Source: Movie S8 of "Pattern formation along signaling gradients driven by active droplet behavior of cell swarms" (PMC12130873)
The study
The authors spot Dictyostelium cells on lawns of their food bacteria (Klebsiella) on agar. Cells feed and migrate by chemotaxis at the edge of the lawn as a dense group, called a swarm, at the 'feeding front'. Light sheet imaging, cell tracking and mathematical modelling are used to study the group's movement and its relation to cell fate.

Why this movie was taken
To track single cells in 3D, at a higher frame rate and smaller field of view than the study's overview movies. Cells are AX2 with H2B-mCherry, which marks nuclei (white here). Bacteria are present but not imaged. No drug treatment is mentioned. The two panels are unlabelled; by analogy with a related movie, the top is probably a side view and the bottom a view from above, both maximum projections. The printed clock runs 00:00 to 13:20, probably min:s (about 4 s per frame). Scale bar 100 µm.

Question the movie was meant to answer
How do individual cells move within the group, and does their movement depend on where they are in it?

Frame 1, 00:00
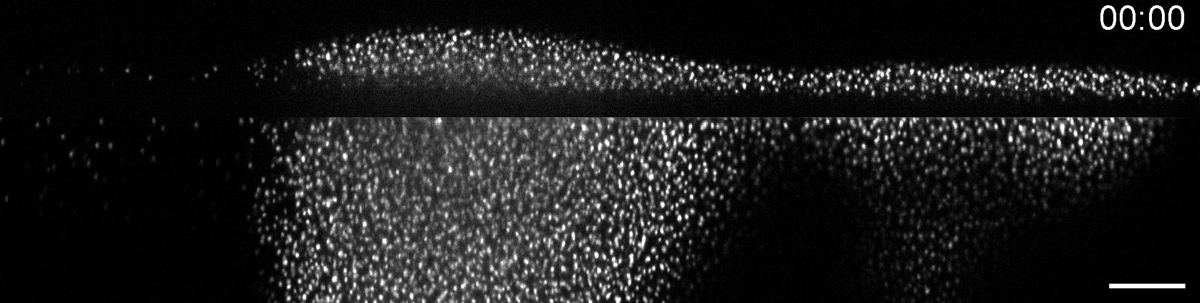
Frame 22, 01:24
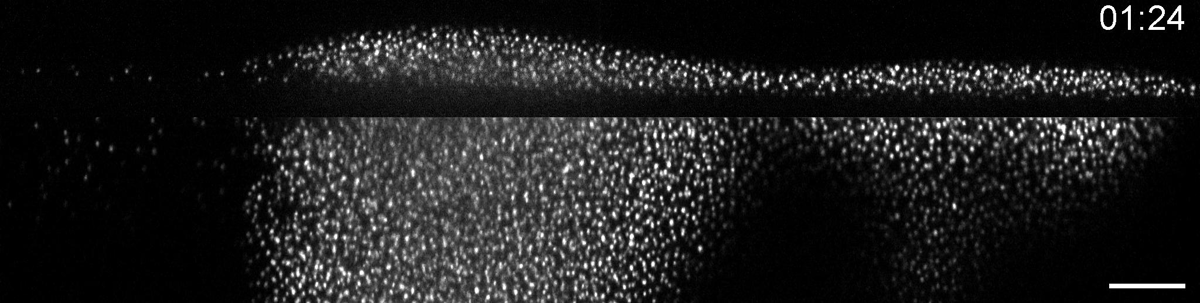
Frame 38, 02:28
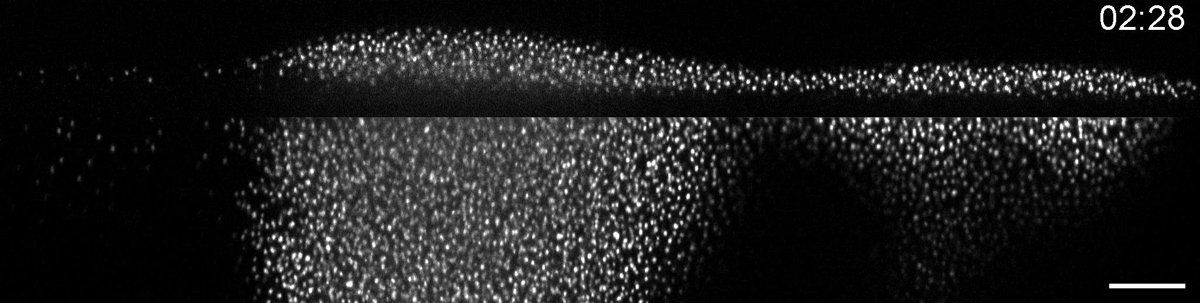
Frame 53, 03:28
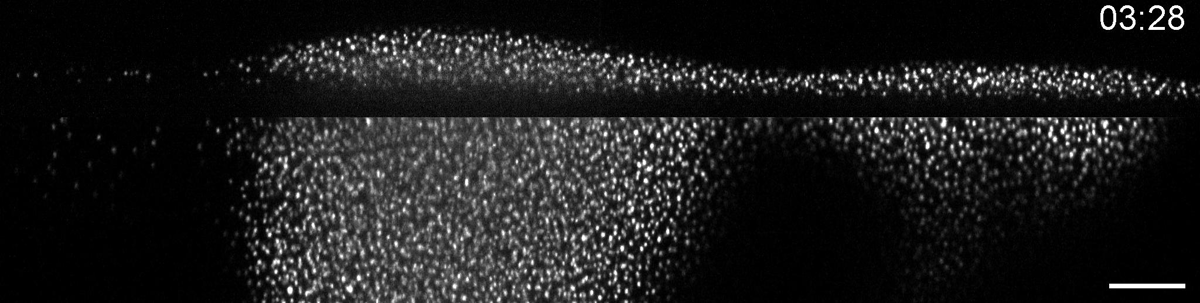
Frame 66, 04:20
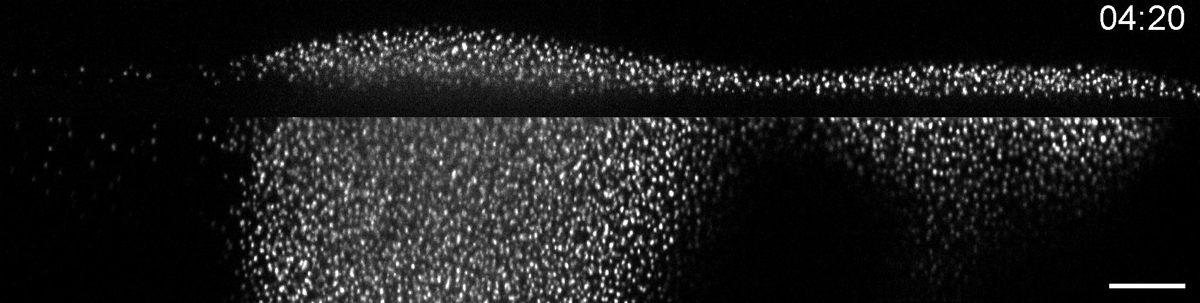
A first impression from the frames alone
The dome keeps its shape despite strong internal shear, so cells probably circulate vertically within the swarm. Earlier measurements put upper nuclei at about 10-12 µm/min and those near the agar at about 3-5, throughout the movie. Over 13 min this would offset top from bottom by very roughly 80-100 µm. Yet the sheets show nearly the same profile at start and end, with a steep front, a crest about a third of the way back and a long tail. If the layers never exchanged cells, the top should overhang or spill over the front and the base should trail out behind. Constant shape plus shear therefore suggests cells sink near the front and rise toward the rear, like a tread. The authors report the depth contrast in a related swarm, but the background does not mention circulation. It would give every cell periodic access to the bacteria at the leading edge and mix cells of different feeding history, which bears on fate. No cell has been seen completing a circuit, and gain at the front by recruitment plus loss of deep cells at the rear could also balance the shear.

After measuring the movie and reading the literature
Amoeba swarm advances like a rolling tread
In this advancing mound of amoebae the upper cells move about twice as fast as the deepest ones while the mound keeps its shape, and the source paper already measures, from 3D tracks, the circulation that the reader inferred.

What this movie cannot show comes first. If cells circulate like a tread, they should sink at the front and rise at the rear. I tested that and did not find it: front track segments moved down in 157 of 286, rear segments moved up in 326 of 670, and the rear mean had, if anything, the opposite sign. The expected vertical speeds are only about 0.6-0.7 µm/min, measured in a flattened side view, so this is a weak negative, but it is not support. No cell was followed round a loop.

The observation itself stands. A group of feeding Dictyostelium advances as a low dome whose outline late in the movie overlays the early one after a 94.7 µm shift, to within 2 µm on a height of about 90 µm; it travels at about 7.4 µm/min. Nuclei within 10 µm of the surface advance at 11.2±0.4 µm/min, those at 50-65 µm depth at 5.3±0.6. The top layer beats the deep layer in 10 of 10 time blocks; the top outruns the dome in 10 and the deep layer lags it in 8. Yet 65 of 163 deep segments were not slower than the dome, so the layers overlap widely. A method without linking mostly agrees. The shed clump in the same field hardly advances, which excludes stage drift. The shape is not perfectly constant: the neck behind the dome thins.

Movie S4 shows the same ordering at the shortest interval, though one longer-interval test lost it. Movie S9 shows it weakly.

From shear and constant shape alone, circulation is the better inference, since rear cells still move forward, but gain at the front and loss at the rear could contribute. The source paper decides between them. From 3D tracks it reports that 'cells at the swarm rear climb to the surface and cells at the swarm front move to the floor', with a cycle of about 2 hours. It cites this movie for the tracking and plots closed streamlines (Fig. 5D; Fig. S10D); Fig. S9 shows the horizontal shear in three repeats. It adds that the vortex persists during shedding, with floor cells contributing more to clumps, and that core motion is largely random. Mean circulation therefore does not mean every cell makes regular laps, or that every cell regularly visits the food, as the first reader suggested.

The observation is confirmed; the interpretation is supported by the authors' data, not by my vertical measurements. It is a headline result of the source paper, and nothing here is new.

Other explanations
1) Recruitment at the front plus shedding of deep cells balances the shear without circulation: 5% as the whole explanation, probable as a contribution. For: my vertical means do not show the legs; a clump is separating; the paper says floor cells contribute more to clumps. Against: few cells lie ahead, and lower cells in the rear still advance at about 6 µm/min and upper ones at about 11; the paper's 3D field has vertical legs. 2) Deep speeds underestimated by mislinking: about 3% as sole cause. For: deep nuclei are dim and sparsely sampled (67 against 215 segments). Against: two link-free measurements give the same order (S8; S4), and the authors' 3D tracks go lower still, near zero at the floor. 3) Random mixing instead of ordered circulation: about 5% as full replacement, but certainly co-existing. For: Péclet number about 1 in the core, broad orientations, my null vertical means. Against: the averaged 3D field is a vortex.

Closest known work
PMC12130873 (source paper, the only one opened): same claim, strain, setting and fate consequence, with vertical legs measured in 3D; what differs is that I measured 2D projections and could not see the legs. Nothing is left as new. Not opened, openings only: PMC9623536 (rotational movement in Dictyostelium mounds) and PMC6491038 (thin-film theory of spreading bacterial swarms). The source paper itself notes vortex motion in neural crest groups.

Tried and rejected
Vertical velocity by tracks and by correlation: null or inconsistent. One binning gave front mid-depth -1.03±0.49, not upheld by block bootstrap; the shed clump's surface gave -1.99±0.56, unexplained. Long tracks (90+ frames): 55, too few. Crest detection in a check was caught by the clock mask and low front thresholds by stray cells, so registration was used. S9 at lag 2 was pixel-quantised. S4 failed first, was rerun; its lag-2 early window does not support the ordering. Not run: a sheared synthetic control; 3D tracking, which needs the raw stacks. Searches 19, 20, 27 and 28 found no closer paper.

